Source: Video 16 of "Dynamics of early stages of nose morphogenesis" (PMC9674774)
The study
The author films living chicken embryos by time-lapse microscopy, from the flat early embryo to the formation of the eyes and nose, and tracks tissue movements to ask what mechanical processes shape the nasal area.

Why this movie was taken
It is one of a series filming the nasal area at increasing magnification during the period when the nasal pit forms. The embryo is dissected so that the side or front of the head, normally hidden, can be seen. It is untreated and unstained: ordinary white light, no fluorescence, so grey levels show only optical contrast. Single panel, listed as 3X on a Leica binocular. Scale bar 250 µm. No structures are labelled in the frames. Frame interval, total duration, exact stage and view are not stated for this movie.

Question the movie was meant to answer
How do the surface and surrounding tissue of the nasal territory move and change shape over the period of nasal pit formation, and are any such changes related in time?

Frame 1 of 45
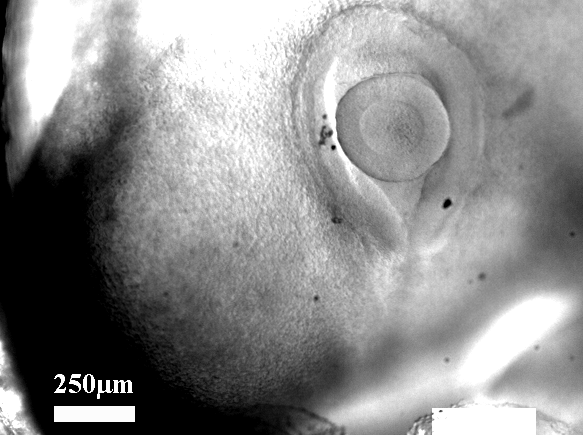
This is the side of a living chick embryo's head, where the eye and the future nose develop as neighbours. The optic cup, an outgrowth of the forebrain, surrounds a lens made from surface ectoderm. The cup is still open along a groove on one side, probably the optic fissure, which normally marks its ventral side. The lens is already a sharply bounded disc about 340 µm across, and its inner ring probably marks the remaining vesicle cavity or the elongating fibre cells. No dark pigment layer masks the cup, which fits an early stage, perhaps around the third day.

The nasal territory is probably the broad, finely grained tissue between the eye and the shaded front of the head. From other work, the olfactory placode is a thickened ectodermal patch over forebrain and neural-crest-derived mesenchyme. It sinks into a pit as its cells change shape and the surrounding rims grow, and its lining later forms the olfactory epithelium.

Here that surface looks smoothly rounded, with no clearly bounded pit, so invagination has either not begun or is too shallow to show in transmitted light. The movie asks whether the surface buckles inward on its own or in step with movements of the eye and neighbouring facial tissue.

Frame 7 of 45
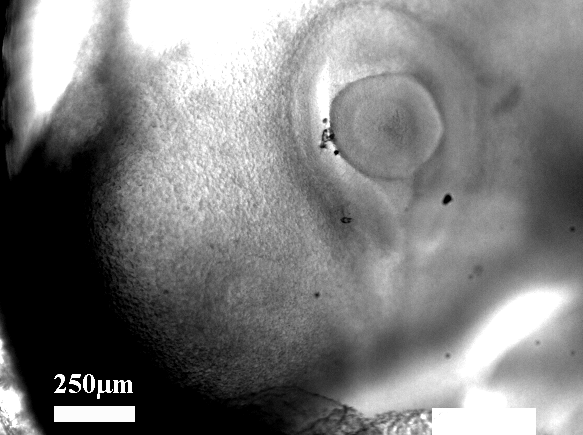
The nasal surface and the eye are drawing toward each other, with no clear pit yet. The lens and optic cup move about 20 µm toward the nasal territory, while the fine grain of the nasal ectoderm moves about 18 µm toward the eye. Their separation therefore falls by about 30 µm, or 4%, fastest at first. The nasal surface also shortens within itself by 2–3% in both directions, so this is neither drift of the whole head nor a one-way foreshortening by tilt alone. The ectoderm and the tissue between eye and nose may be contracting, but rounding of the head or shrinkage after dissection could also produce it. A speck beside the optic fissure moves toward the lower face and back of the eye a little faster than the grain around it, so it may be loose.

The lens stays close to its starting diameter, so it has not grown. Its inner ring and the fissure edges fade as the eye leaves focus, which says nothing about fibre growth or fissure closure.

In the lower nasal territory, very faint curved shading now interrupts the smooth dome. It could be the first shallow bending of the placode, appearing as the tissue contracts, but it has no definite rim.

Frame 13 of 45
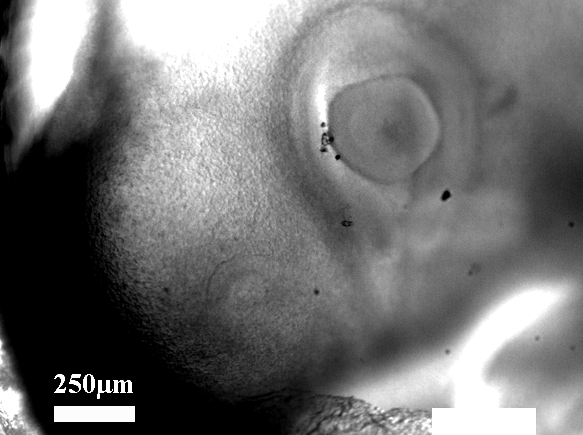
The olfactory placode now shows a definite outline, so its ectoderm is probably starting to bend inward while the nasal surface and eye go on converging. The faint shading in the lower nasal territory has sharpened, gradually rather than in one jump, into a fine arc. The arc lies along the part of the placode facing the front and top of the head, around a paler centre; the complete patch would be roughly 250 µm across. The opposite side stays unmarked, so the bend may begin asymmetrically, or only one slope may catch the light. In the chick olfactory pit, invagination starts around stage 17 and involves apical narrowing and cell elongation (PMC4736041), but no cell shapes can be resolved here. Better focus could also sharpen the line.

The eye drifts about 10 µm more, and the separation between lens and placode falls by another 16 µm or so, more slowly than before. The nasal surface shortens by a further 2% in both directions. The outline therefore emerges during this contraction, which links them in time but does not show that one drives the other.

A shaded crease on the upper dome, already faintly present in the glare at the start, is easier to see as the light dims; it may be a shallow fold between the nasal territory and forebrain. The dark speck by the fissure moves with several distant specks, so it is not a skin marker.

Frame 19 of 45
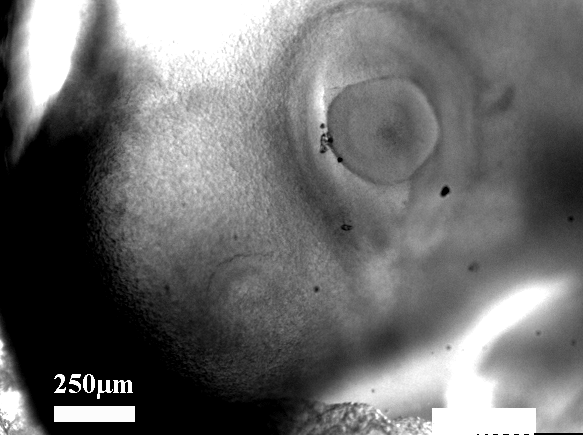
The olfactory placode probably continues to bend, with its rim now clearest on the side facing the eye and top of the head. That part of the arc gradually darkens and lengthens slightly toward the eye, while the front-facing part softens a little and the opposite side remains unmarked. The patch does not widen, so the slope may be steepening locally, as expected if invagination starts unevenly. The eye sharpens while the dome's grain softens, so a shift in focal depth could account for part of this.

The convergence of eye and nasal surface is nearly over. Their separation falls by only about 5 µm, the nasal surface shortens by little more than 1%, and the lens barely drifts and has not grown. The rim therefore goes on changing after most of the contraction has finished, so the two overlap at first but are not locked together.

A speck at the eye–nasal boundary moves about 12 µm toward the lower face, while the one by the fissure moves a similar distance the other way. The grain of the ectoderm follows neither of them, so they are loose or off the embryo and do not show tissue shear.

A fissure edge is visible again below the lens, supporting the earlier view that its fading was focus, not closure.

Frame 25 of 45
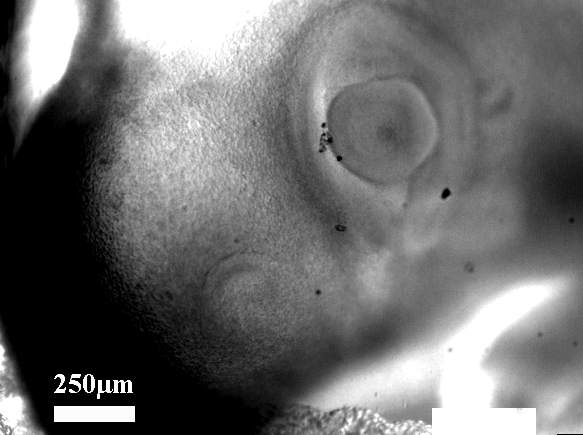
The olfactory placode is probably still bending, and more of its rim now takes part. The front-facing part of the arc, which had softened, becomes distinct again. It joins the eye-facing part in a smoother curve, with one or two fainter arcs nested inside it. These could be successive steps on a slope descending into a shallow pit, but transmitted light cannot measure depth, and slightly better surface contrast could contribute. The side facing the lower face remains unmarked, which still fits uneven invagination.

The nasal surface meanwhile swings about 20 µm toward the front and top of the head, with the largest move in a single step midway. The rim travels with the ectoderm grain around it and keeps its radius, so the placode is being carried and is not widening. Placode and lens stay the same distance apart, and the line between them turns by about 1.4°. The lens itself turns by about 1°, so the head is probably rotating slightly as one piece.

The lens has not enlarged and its centre barely moves while the rim sharpens, and the earlier convergence of eye and nose has stopped. Bending does not appear to need either to continue.

The speck at the eye–nasal boundary slips about 17 µm toward the front over three steps, then stops, while the skin around it does not follow; it is probably loose.

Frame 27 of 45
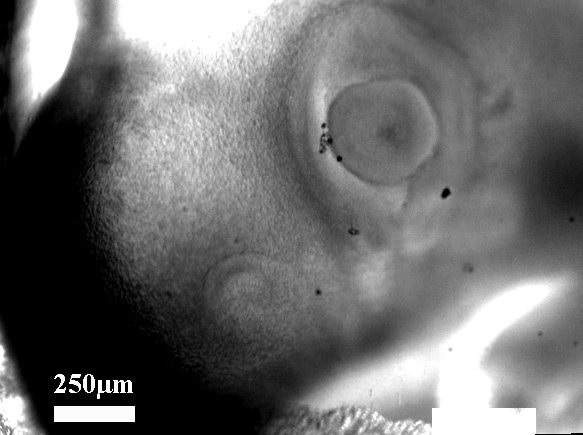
The olfactory placode does not measurably change over these two steps. Its rim stays in place to within a micrometre or two, and the patch does not widen. The thin outer line softens slightly, leaving the broader shaded band and the paler, curved centre easier to notice inside it. The surface grain softens at the same time, so this is more likely a small loss of focus than further bending. The inner relief still fits a shallow slope extending inward from the rim, and the side facing the lower face is still unmarked.

The lens and optic cup hold their size and position to within a few micrometres, and their distance from the placode is unchanged, so the head is at rest between movements.

The speck at the eye–nasal boundary jumps about 40 µm back toward the optic fissure in a single step, then stops, while the neighbouring specks and tissue grain barely move. Ectoderm attached to the deeper tissue would not jump and reverse like this, so the speck is almost certainly loose debris.

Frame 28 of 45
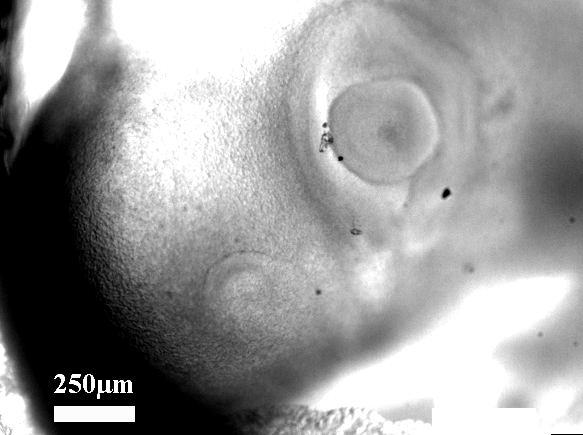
The olfactory placode and eye do not visibly change shape over this single step. The whole field brightens at once by about 40%, which lights up ectoderm that had been lost in shadow, so the apparent widening of the head toward the front is a lighting change, not growth. The lens keeps its size, and lens and placode each lie within a few micrometres of their earlier positions.

The extra light shows the surface ectoderm as a finely pebbled sheet continuing around the front of the dome. Bumps of roughly 10–20 µm could be the outer faces of single cells or small groups, though no cell borders are resolved.

The placode's rim is an easily seen thin line in the same place, with the paler curved centre still inside it. Its contrast against the surrounding skin has not increased, so its clearer look should not count as bending. The persistent inner relief still fits a shallow depression, with the side facing the lower face unmarked.

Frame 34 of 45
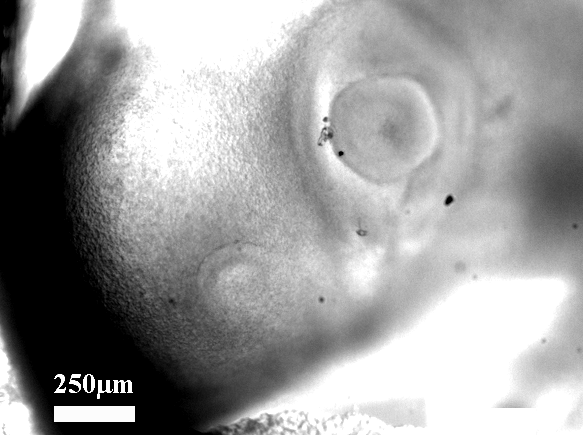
The whole visible head is rotating slightly, carrying the lower face and olfactory placode toward the front and top of the head. The placode's rim and pale centre shift roughly 35 µm that way, together with the pale tissue below the eye, and the head's lower margin lifts. The movement is slow at first and mostly happens in the last three steps. The lens centre rises only about 7 µm without changing size, and the eye–placode distance stays constant to within a few micrometres. The lens itself turns by about 2.5–3°, the same as the nasal surface and the line joining the two. This is therefore a nearly rigid rotation pivoting near the eye, not stretching between eye and nose. Flexion of the growing head could cause it; so could settling of the dissected embryo.

Within the placode, the nested inner ring looks rounder and more complete around a compact, bright centre, consistent with a shallow depression, although tilt could also improve its contrast. The rim keeps its size as it is carried along.

The specks by the fissure, over the nasal skin and beyond the head margin drift together about 20 µm in the opposite direction, so they probably lie off the embryo and do not track ectoderm.

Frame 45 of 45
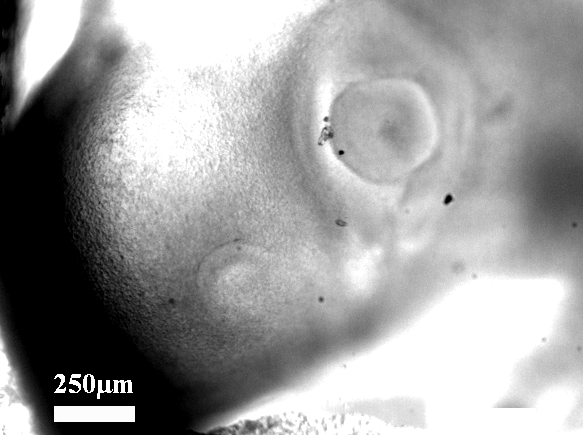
The olfactory placode holds its shape over this last stretch, which holds only three new time points because one image is held on screen while labels are shown. Its rim and pale centre stay within a few micrometres, and the inner ring becomes no clearer, so there is no sign of further deepening. In the held image the author labels this contour "Nare open" and the neighbouring disc "Lens", confirming both identities; the last frame is unlabelled. The author evidently reads the depression as the opening nasal pit, though its depth cannot be measured here and the side facing the lower face remains unmarked.

The rotation of the head has also died away within two steps, leaving lens and placode almost fixed relative to each other. A brief shift followed by rest fits settling of the dissected head better than steady growth, so I now favour settling, although the rest is seen only briefly. The eye–nasal speck meanwhile travels about 70 µm and turns as it goes, confirming that it is loose debris.

Overall, the placode gained its contour, starting on the front and upper sides, while the nasal surface and eye were drawing together, and the contour went on sharpening after that contraction had almost ended. This fits local bending of the ectoderm that begins with tissue contraction, but does not show what force drives it.

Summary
The nose starts as a patch of thickened surface ectoderm, the olfactory placode, beside the eye. From other work, its cells narrow at their outer ends and elongate as it folds into a pit, starting around stage 17 in the chick (PMC4736041). No frame interval is given, so times are frame numbers. At frame 1 the territory is a smooth dome. Between frames 1 and 13 the nasal surface and the eye draw together: the lens–placode separation falls from about 677 to 632 µm, quickly at first, and reaches about 627 µm by frame 19. The nasal surface itself shortens by about 6% in both directions by frame 19, while the lens does not enlarge. A faint contour appears near frame 7 and is a definite arc by frame 13, on the front and upper sides. By frame 25 more of the rim and some nested inner relief are visible, consistent with a shallow depression. The head then rotates slightly as one piece, first between frames 19 and 25 and more strongly between frames 28 and 34, and rests. In frames 37–44 one held image carries the author's labels "Nare open" and "Lens". Frame 45 shows a rounder contour around a bright centre.

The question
Partly. The nasal surface contracts toward the eye, and the localized, persistent contour emerges during that contraction (frames 1, 7 and 13). The contour goes on sharpening to frame 25, after the contraction has nearly stopped by frame 19, so the two overlap in time without staying coupled. Afterwards the contour keeps its size (frames 28 and 45). The later rotation carries the existing contour along, keeps the eye–placode distance constant and turns the lens too, so it probably reflects settling or flexion of the head and not the cause of the pit. Dust and loose debris do not track tissue; the grain of the ectoderm does. Depth is not measured, and lighting alters how easily the rim is seen (frame 28), so the movie shows an order of visible events but not the rate of invagination or the force behind it.

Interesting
The rim stays unmarked on the side facing the lower face. The pit may form as a horseshoe, as known nasal prominences do, leaving that side open toward the mouth. In another embryo filmed in profile by the same author, the nare is also marked most strongly on its upper side. I am moderately sure of the asymmetry and less sure of its cause, since shading could hide a slope. Optical coherence tomography, or membrane-labelled confocal imaging with sections, would test it.

The nasal surface shrinks almost equally in both directions while eye and nose approach by about 50 µm (frames 1 to 19). Equal shrinkage argues against a simple tilt, and the other profile movie also shows nare and lens approaching. It could be active contraction that helps the placode buckle, or rounding or shrinkage of the head after dissection. Cutting the surface to measure its tension, or blocking myosin locally, with depth imaging, would separate these.

The placode swings about 3° around the lens between frames 28 and 45, and the lens turns by the same amount. This could be facial flexion pivoting near the eye, or settling of the dissected head, which I favour. Imaging an immobilized embryo would test it.

A pale patch between the eye, placode and lower face is already visible in the first half and shifts with the placode. It could be thinner tissue, perhaps an early groove between the nasal and maxillary prominences. I am unsure, because the lighting also brightened at frame 28. Constant illumination and thickness measurements would test it.

